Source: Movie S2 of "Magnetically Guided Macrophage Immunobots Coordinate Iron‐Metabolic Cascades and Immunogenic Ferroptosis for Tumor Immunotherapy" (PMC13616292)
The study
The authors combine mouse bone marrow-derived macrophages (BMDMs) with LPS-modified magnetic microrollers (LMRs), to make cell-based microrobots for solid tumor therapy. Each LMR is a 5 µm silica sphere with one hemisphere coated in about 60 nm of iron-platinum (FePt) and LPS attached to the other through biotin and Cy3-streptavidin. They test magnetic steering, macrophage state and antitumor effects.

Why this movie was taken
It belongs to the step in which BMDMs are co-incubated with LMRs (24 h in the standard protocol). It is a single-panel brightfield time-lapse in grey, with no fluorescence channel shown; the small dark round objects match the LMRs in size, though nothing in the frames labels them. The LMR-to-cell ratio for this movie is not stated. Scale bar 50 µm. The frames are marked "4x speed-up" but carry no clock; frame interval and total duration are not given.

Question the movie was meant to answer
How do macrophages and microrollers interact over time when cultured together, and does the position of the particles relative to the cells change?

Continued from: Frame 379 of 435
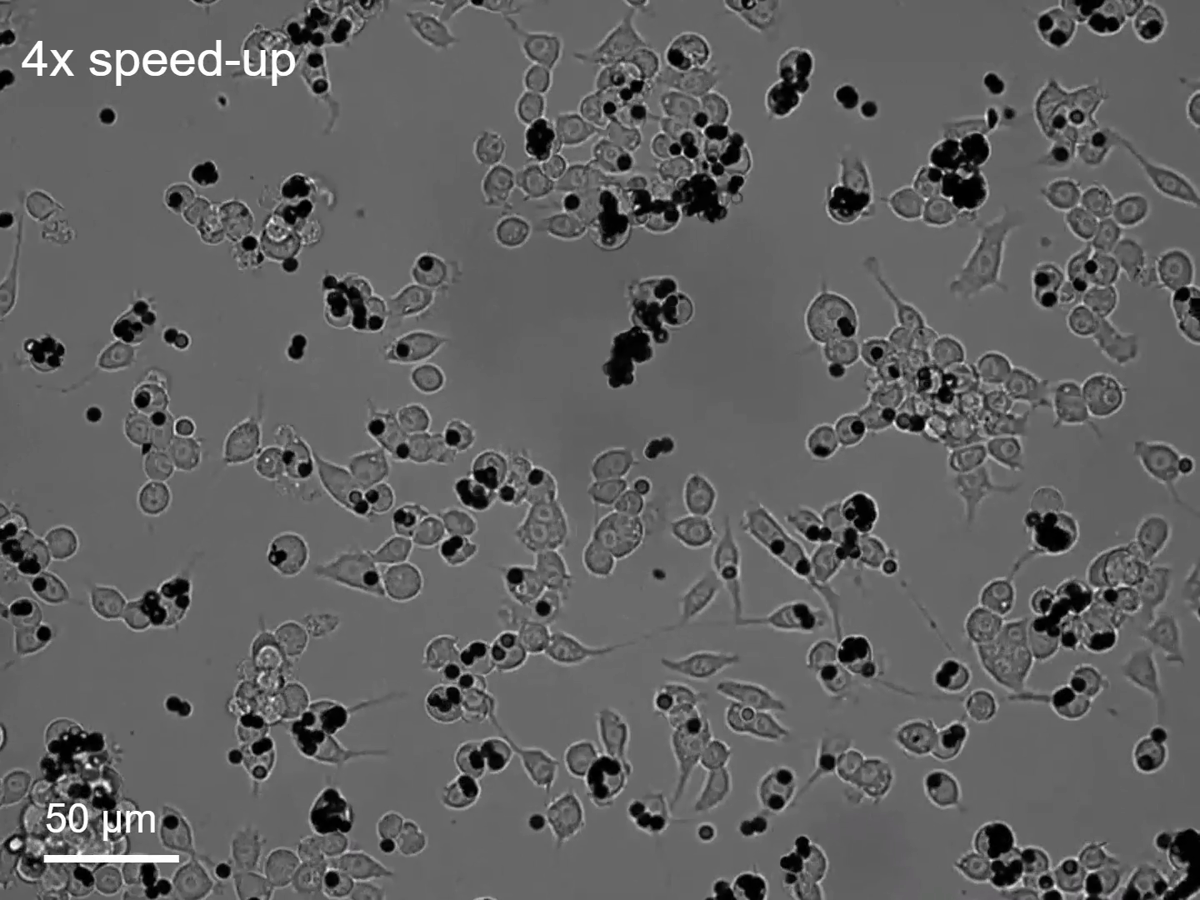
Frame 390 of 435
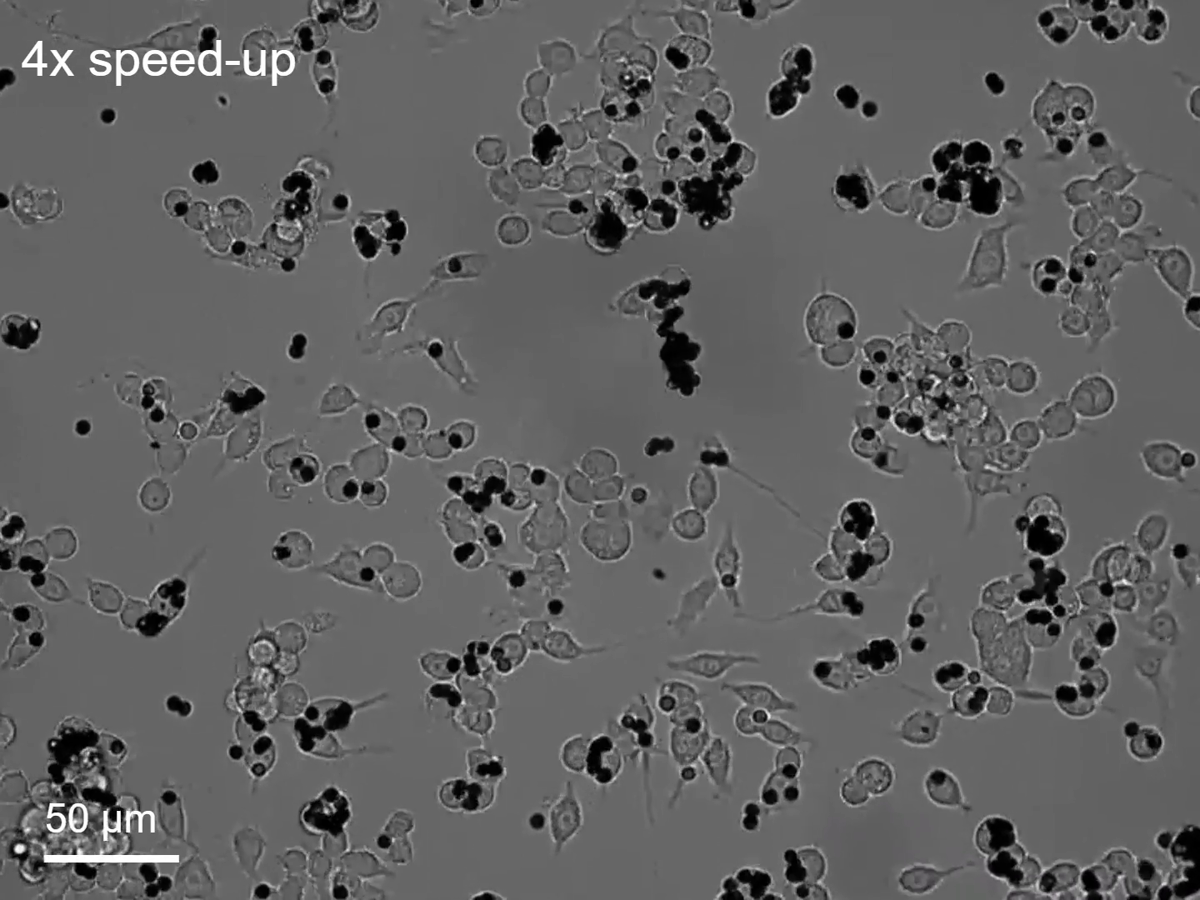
Macrophages are now moving cargo on thin processes as well as under their cell bodies. Right of centre, a pale-centred sphere at the edge of a loaded group leaves along a strand and appears beside a loaded cell below, about 40 µm away. A process shortening with its cargo attached probably reeled it in, so a tether can apparently pass a particle between groups. From the same group, a small cell carries a pair outward, quickly at first, then almost stops about 50 µm away, still joined by a strand.

Ordinary hauling continues: at left, a compact load travels steadily about 50 µm to other cells, trailing a fine process partway.

The large central aggregate opens from a column into a chain as its loaded neighbour spreads, again favouring surface holding over engulfment for much of this load.

The rounded macrophage with its particle remains undivided, so mitosis is unconfirmed. The wandering trio stays free.

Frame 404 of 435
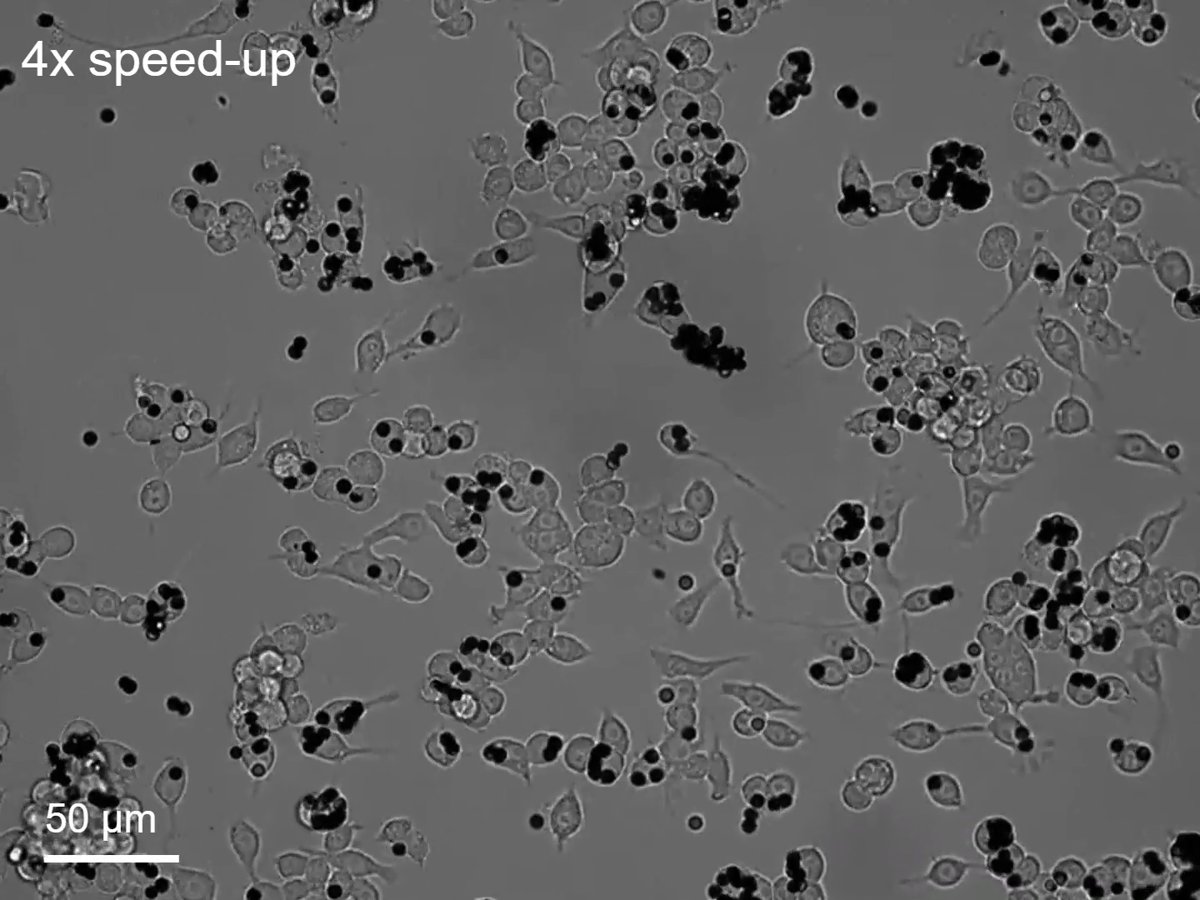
Macrophages can divide with cargo aboard. Left of lower centre, the macrophage that had rounded up becomes grainy and lobed, then separates into two cells of similar size, while its dark load now shows as two touching spheres at their junction. Mitosis and cytokinesis explain this best. In macrophage-like cells elsewhere, ingested beads are shared between daughters by chance (PMC2535564); here the spheres stay together, but their final owner, and whether they are inside a cell, cannot be read.

The large central aggregate is divided between a portable load and a remainder. The loaded neighbour draws its end of the chain into a rounded outline and the rest contracts into a dense clump; a gap opens between them, then they touch again. The remainder is too large for one cell and is probably held only at the surface.

At left, a compact load crosses a free pair, leaves it behind and travels roughly 50 µm to the upper-left group, where it meets scattered spheres and ownership becomes unreadable.

In the sparse centre, the small cell carrying a pair moves another 15–20 µm and rounds around it; its strand can no longer be followed to the loaded group, so it is either a trailing tail or a link too thin to see. The wandering trio drifts about as far, up against a cell group, where capture remains provisional.

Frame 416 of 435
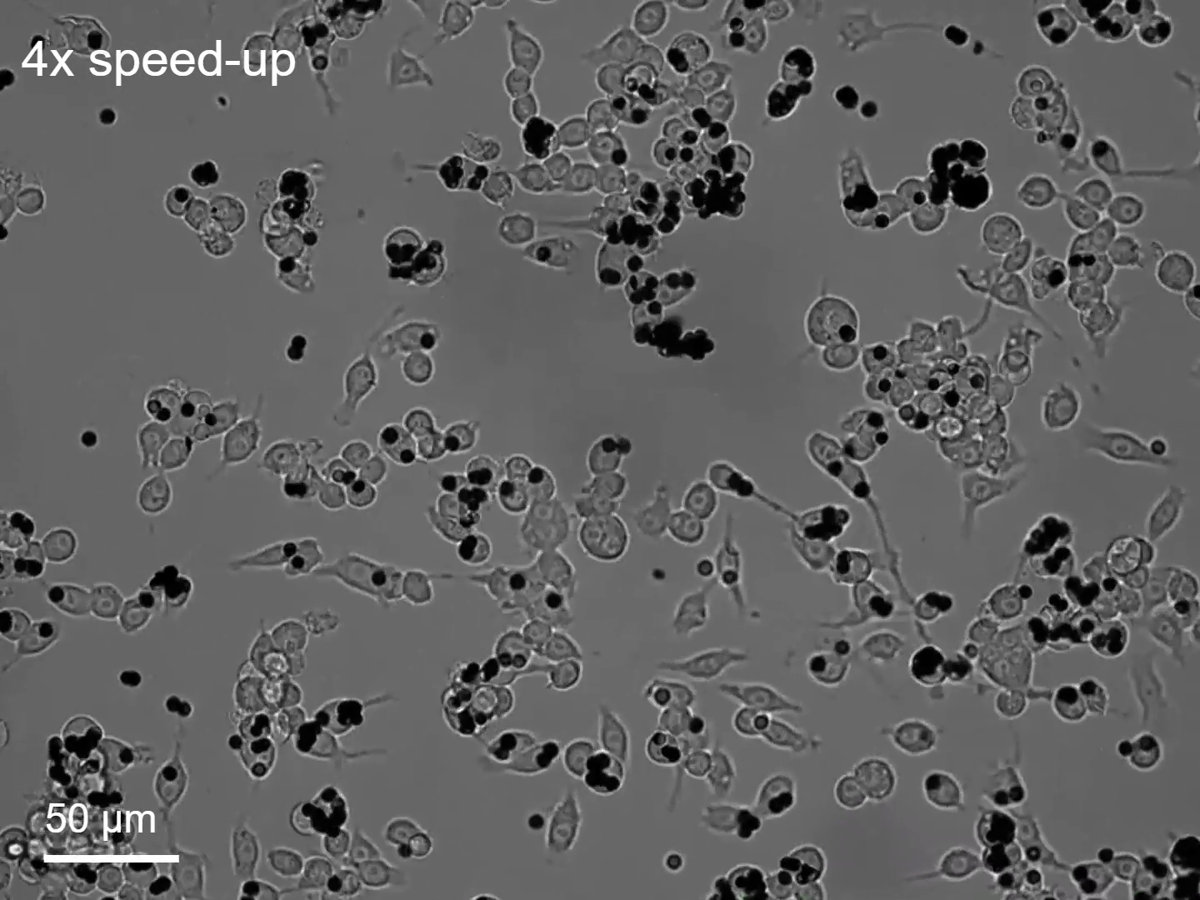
Macrophages are linking the large central aggregate to the upper cluster. Its loaded neighbour moves up against a cluster cell, and their particles string into one bent chain. The dense remainder follows only about 12 µm and stays bunched at the far end, as expected if it is pulled through surface contacts rather than enclosed.

At upper left, a compact load crawls roughly 40 µm up to the cluster's edge. A second load gathers from the scattered spheres I could not assign to an owner, detaches and moves about 25 µm into the vacated place, so those spheres were probably still held.

Right of centre, an elongated carrier crawls up from the loaded group toward the bright cluster, drawing out a long tail. The small carrier in the sparse centre turns back almost 30 µm, and its strand again reaches the loaded group; a link too thin to see had probably persisted.

The wandering trio now overlaps a cell's edge, but uptake is unproven.

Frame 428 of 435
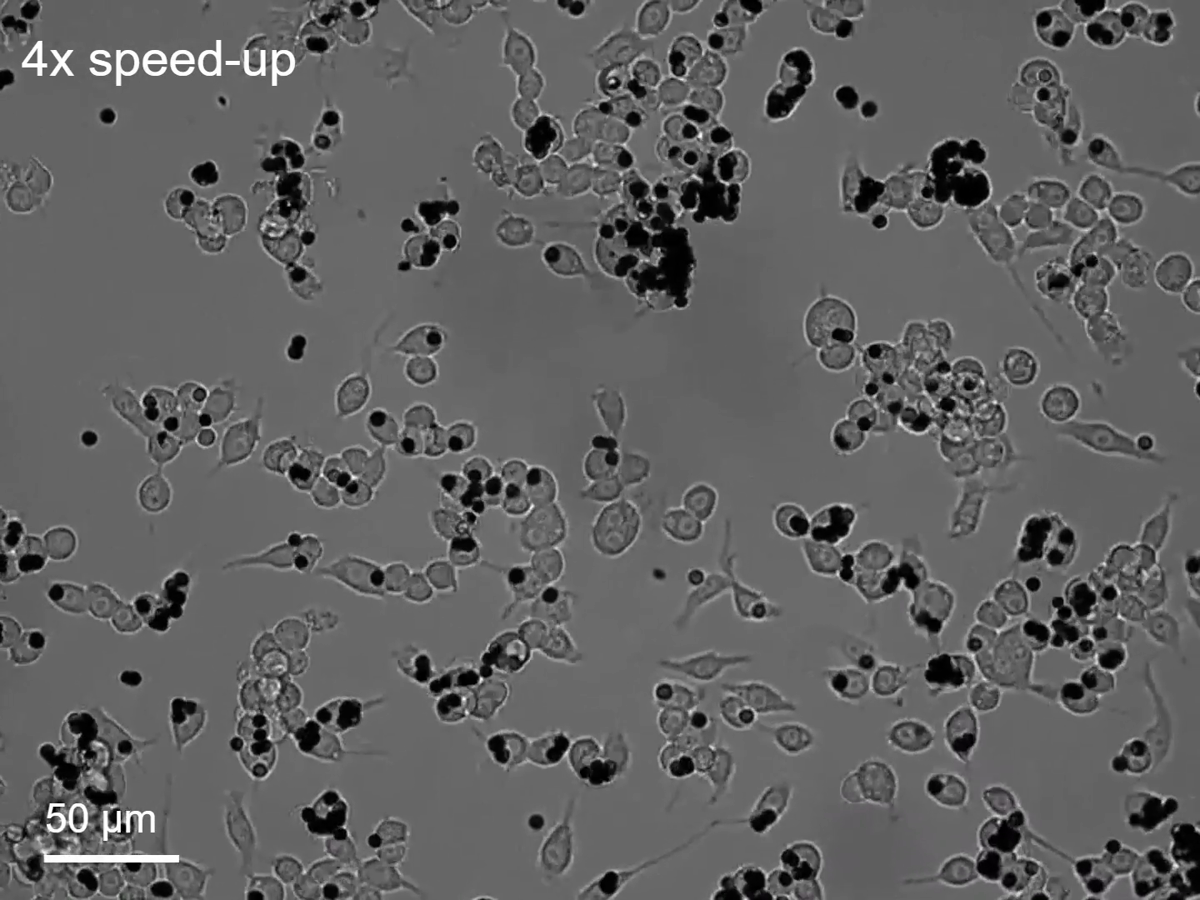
Macrophages now draw the large central aggregate onto the upper cluster. Its dense end rises roughly 25 µm and the bent chain folds into one clump, as sustained traction through linked surface contacts would do. A pale cell shows at its lower edge partway, probably the small cell I lost under the clump, so it may have kept hold.

Other loads move in opposite ways. A compact load leaves the end of the upper cluster's cell chain and travels about 65 µm to the upper-left group, while the load it passes opens into scattered spheres, again probably by cell spreading.

The small carrier in the sparse centre returns steadily, about 25 µm, to the loaded group as its strand shortens. The strand therefore probably acts as a tether rather than a simple trailing tail, and a carrier that ranges far can still be brought back with its cargo.

The wandering trio stays between cells as one elongates past it, which favours capture, with uptake still unproven.

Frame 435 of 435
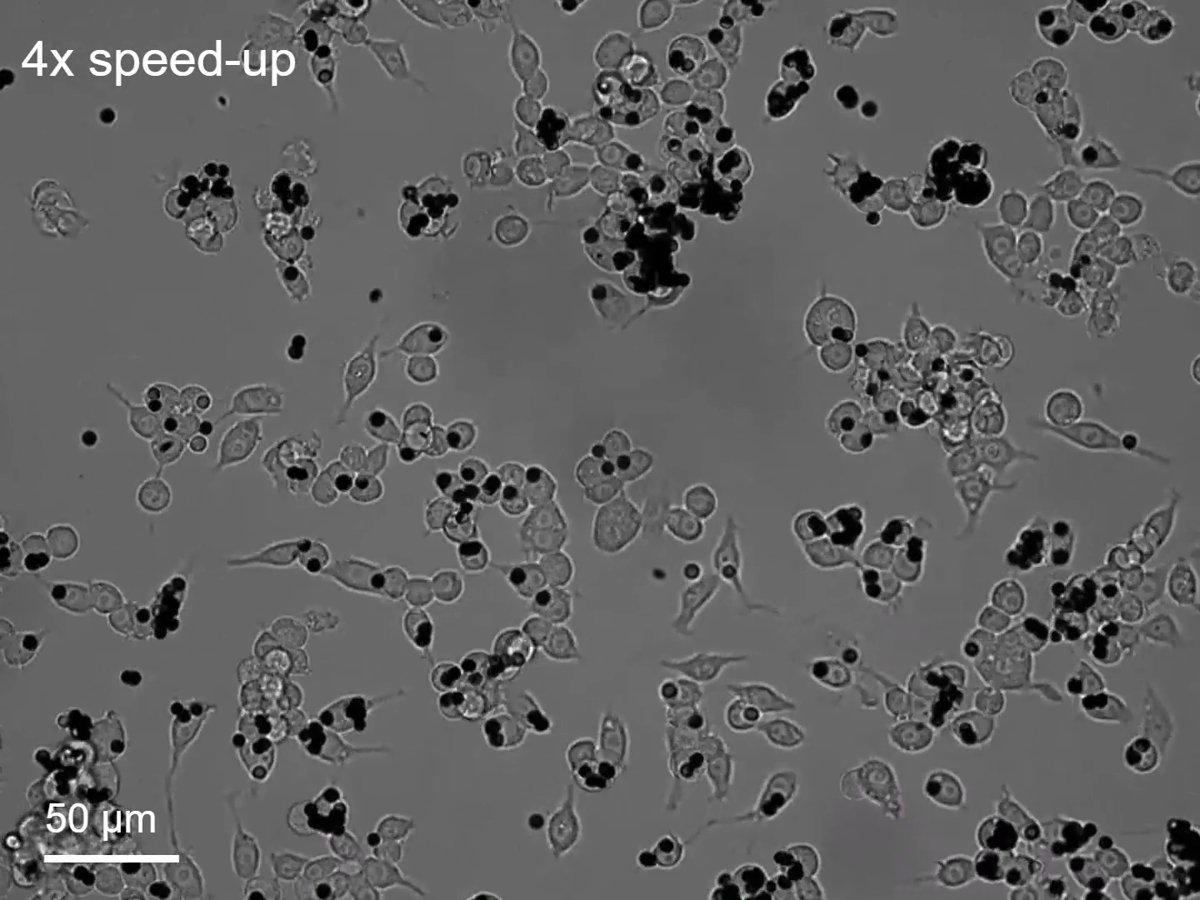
Macrophages are still redistributing cargo as the movie ends. Right of lower centre, a cell pulls out of a shared row with two or so particles at its front, crawls about 30 µm to another loaded cell and draws out a thin tail. The tail is then lost from view, and the combined load is rearranged from a compact clump into a column. The remaining row gathers into a tight group, so separation has divided the original load and fusion of two loads has made another.

The wandering trio now looks captured: the elongated cell above it retracts into a rosette with its neighbours, and the spheres separate among these cells, though internalisation is unproven. The large central aggregate narrows and packs against the upper cluster's particles, as continued traction through shared contacts would produce.

Overall, particles moved from scattered and free toward cell-associated loads, but binding stayed dynamic. Magnetic load per macrophage would therefore probably remain uneven; some isolated spheres are still unclaimed.

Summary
Macrophages find LMRs by crawling and probing, grip them through surface receptors, pull with actin-based traction and can enclose them by phagocytosis. No clock is given, so times are frame numbers. At frame 102 many cells already carried particles, but aggregates and single spheres lay free. By frames 134–155 cells were seizing free groups and dragging clumps up to 40 µm while untouched particles stayed put. Loads then travelled with cells, up to about 90 µm in one interval (155–185), but were repeatedly spread, regathered, split and merged, so much cargo was probably held at the surface at least for a time. The clump beside the upper cluster was pulled in by frame 246. Three spheres came off a loaded cell soon afterwards and wandered free. The large central aggregate stayed put through frame 352, jumped about 35 µm to a loaded pair at 353, then was drawn stepwise onto the upper cluster by 428–435. Several particle-free cells (200–334) and one loaded cell (about 396–404) apparently divided. By the end most particles were cell-associated, loading remained uneven, and a few spheres were never claimed.

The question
The movie answers it partly. It clearly shows that macrophages actively collect LMRs and that particle position changes from free to cell-associated: compare frame 102 with 435, and follow the central aggregate, free in frame 332, attached to a loaded pair in 379 and packed against the upper cluster in 435. Capture is reversible: the trio was part of a cell's load at 244, free by 254, touched by a cell at 332, released again by 353 and apparently recaptured by 435. The movie does not establish that particles move from surface to interior. Compact loads within rounded outlines suggest uptake (155, 212), but loads that reopened at 206 and 232 warn against assuming it, because one brightfield plane cannot separate the two.

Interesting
First, an aggregate larger than any single cell was moved by groups of macrophages (353–435). Linked cells may pool traction. I am confident of the transport, less of cooperation, and the first jump could include magnetic attraction between caps. Traction force microscopy, or myosin inhibition, with single versus clustered cells and demagnetised particles would test it.

Second, loads split and merged on contact, and a sphere apparently moved along a strand between groups (379, 390). Strands often shortened and brought separated cells back together (336, 366, 428). This could redistribute magnetic load between cells. Redistribution is likely; true transfer between owners is uncertain. Mixing differently labelled macrophages, with membrane dye and confocal stacks, would identify owners and distinguish tails from bridges.

Third, round macrophages gave rise to pairs, mostly without particles (about 200, 236, 246, 304, 330) but once with two spheres, which stayed together at the daughters' junction (396–406). Division is likely, though unmarked, and cells that merely meet can look the same. In macrophage-like cells elsewhere, ingested beads are shared by chance (PMC2535564), so division should dilute the load unevenly. LPS usually restrains macrophage proliferation in other work, so less loaded cells may divide more. EdU and a histone reporter, scored against particle number, would test this.

